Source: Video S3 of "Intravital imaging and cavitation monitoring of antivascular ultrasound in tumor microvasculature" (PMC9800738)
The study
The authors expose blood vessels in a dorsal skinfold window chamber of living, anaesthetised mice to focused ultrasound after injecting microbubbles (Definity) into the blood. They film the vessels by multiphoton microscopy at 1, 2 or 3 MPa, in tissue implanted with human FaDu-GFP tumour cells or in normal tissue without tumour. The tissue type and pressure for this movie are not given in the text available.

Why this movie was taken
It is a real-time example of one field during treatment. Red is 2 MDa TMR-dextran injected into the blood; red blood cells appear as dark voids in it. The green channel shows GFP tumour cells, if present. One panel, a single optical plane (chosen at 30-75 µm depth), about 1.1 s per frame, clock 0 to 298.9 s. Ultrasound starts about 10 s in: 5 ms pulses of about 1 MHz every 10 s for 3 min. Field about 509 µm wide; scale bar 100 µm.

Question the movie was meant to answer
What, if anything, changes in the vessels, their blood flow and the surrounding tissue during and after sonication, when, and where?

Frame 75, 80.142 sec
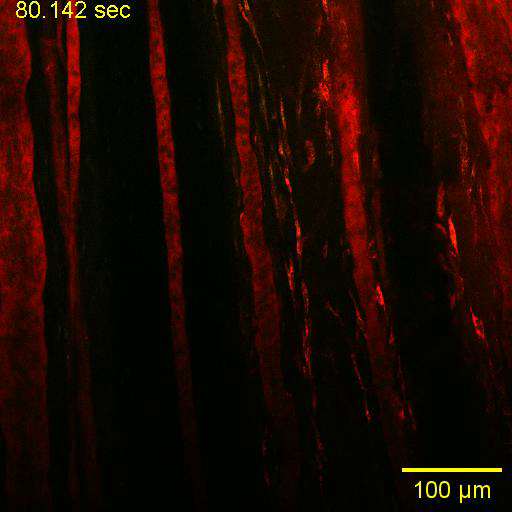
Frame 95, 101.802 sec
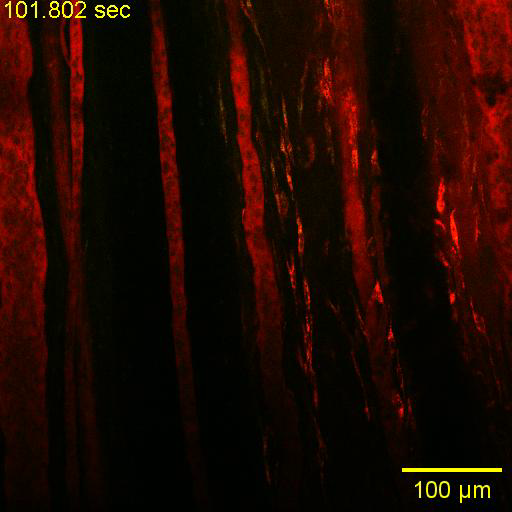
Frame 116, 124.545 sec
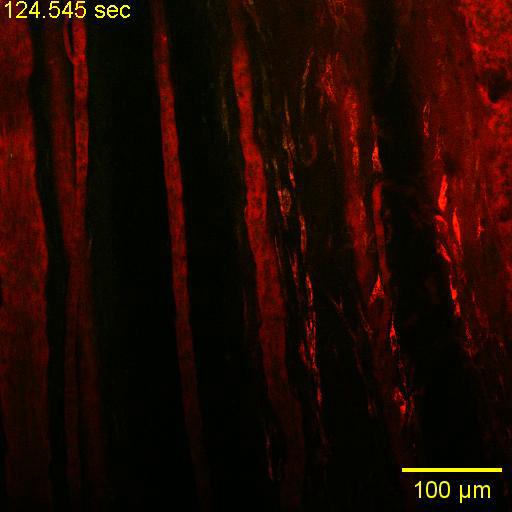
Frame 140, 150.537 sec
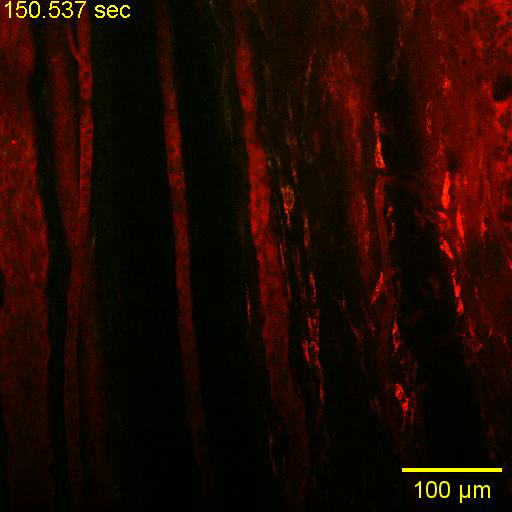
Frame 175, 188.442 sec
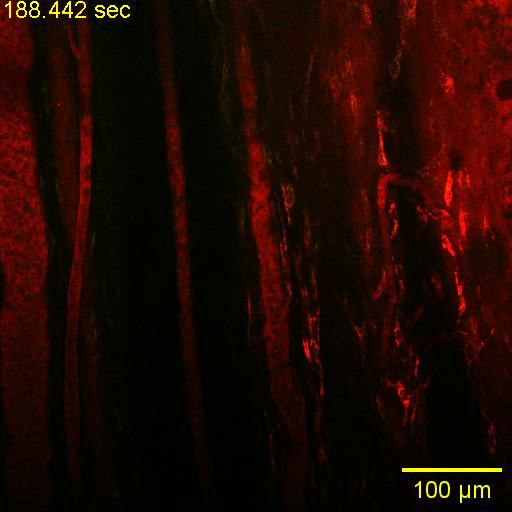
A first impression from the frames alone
A dye-free body gathers at the leak, changes from irregular to a compact oval and stays. Seen: small dark bodies appear near the leaking spot from about 72 s and merge into an irregular void about 20 µm across by about 102 s. It becomes a rounded oval by about 125 s and persists to the end, with bright plasma pockets around it, while blood nearby stops by about 160-170 s. Inference: a platelet-leukocyte plug or packed red cells fits best. A coalesced gas body would also exclude dye, though a gas body should round up almost at once, so the slow rounding argues against it. It could either seal the leak or cause the stasis.

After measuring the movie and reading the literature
A clot forms where the vessel leaked
In one large leaking vessel a patch that excludes the blood dye builds up over about 45 seconds, but the authors already mark this same patch as a clot, and it later slides out of the frame and fades.

What cannot be tested comes first. This movie has no platelet, leukocyte, fibrin or gas signal and one optical plane, so the composition of the dark body, its effect on the leak and its causal role in stasis stay open.

What is seen is one body in one vessel. In the large leaking vessel at the right edge, separate small voids appear at 70-73 s and join in place over about 45 s into an irregular patch of roughly 540 um2, about 26 um across. It excludes dye strongly and holds still while surrounding blood changes from frame to frame. A clot or packed aggregate of blood elements is the best explanation (~85%). A tissue structure moving into the plane is less likely but not excluded; gas is unlikely given the slow, ragged growth.

Three parts of the original observation fail. Rounding cannot be claimed: solidity fluctuates, and the outline is cut by the frame from 108 s. The body does not stay unchanged: it slides toward the edge, and its core brightens from 0.23 to 0.61 of plasma while a neighbouring dark body does not. The texture around it is poorly preserved (0.26, against 0.43 in tissue and 0.77 at the mid vessel), which favours a local plane shift. Flow does not stop by 160-170 s; it creeps to about 194 s.

Order of events is mixed. Lumen texture upstream changed by 20-26 s, well before the body, which suggests an early flow change or a plane shift. Countable dark cells rise only after about 117 s, when the body was already large. So it may be a result of slow flow, add to it, or both.

Of five other movies opened, two show a comparable body: S8 clearly, S4 by eye. I did not find the clot the authors mark in S2, and saw none in S1 or S7 by eye. The S8 void stays dark to the end, so fading does not repeat.

The source paper already reports this event. The legend of this movie says a clot forms in the large right-hand vessel, partly occluding it and changing flow, in tumour tissue at 2 MPa. It counts such occlusions (0.3, 0.3, 6.8 %) and shows merging clumps in Figure 2F. Figures 1, 3, 4 and S1-S3 do not show it. Clotting after microbubble damage is an established model. Only minor, confounded kinetics remain, so I score it low.

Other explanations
Fixed tissue (fat cell, vessel fold) drifting into the plane: ~10%. For: the texture around the body is the least preserved part of the field (best-shift correlation, frame 132 to 276: 0.26, against 0.43 in tissue and 0.77 at the mid vessel), and the body moves more than the landmarks. Against: it starts as separate voids within moving blood. Without a z-stack it is not excluded.
Gas body: ~4%. For: strong dye exclusion during sonication. Against: slow, ragged assembly over ~45 s. No gas contrast available.
Compression or display artefact: ~1%. Codec blocks are visible but do not persist like this.
Causal order: flow change first, body as a consequence, versus body slowing the flow. Undecided; early texture change favours the first, the later rise in countable cells and final arrest (~75 s after full size) allow the second.
Late fading: local out-of-plane shift (favoured by the low texture preservation) versus dye entering or loosening of the clot; not separable.

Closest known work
Nearest: PMC9800738 (source, opened): same movie, same body, same reading as a clot. What is left is only kinetics (about 45 s of growth, later fading), in 1 body and confounded by cropping and plane shift. PMC10405856 (opened, passages): review of platelet aggregation and clotting after ultrasound with microbubbles, with less flow reduction after anti-CD41; same mechanism, no such real-time view. PMC10887035 (opened, passages): activated bubbles of ~18-22 um keep their shape, unlike red-cell clumps; a different agent, bearing on the gas rival. PMC12900673 (opened, passages): coagulation markers rise after pulsed ultrasound with microbubbles; no real-time clot. Hwang 2006, in Table S1 of the source, not opened: platelet adhesion and fibrin thrombus in rabbit vein.

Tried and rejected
Rounding from area and solidity: not a monotonic trend and cropped by the frame from 108 s. Field-wide haze or bleaching as the cause of fading: rejected by the nearby dark body. Whole-field drift as the full cause of the shift: landmarks move too little. Refilling as a general clot property: S8 stays dark, against it. Counting dark cells to date the slowing: rises only after ~117 s, against my earlier statement that single cells were clearly more visible by frame 60-67. Finding the author-marked clot in S2: failed. S8 segmentation before frame 168 mixed clumps with wall shadows, so only later areas (842-1175 px) are used.

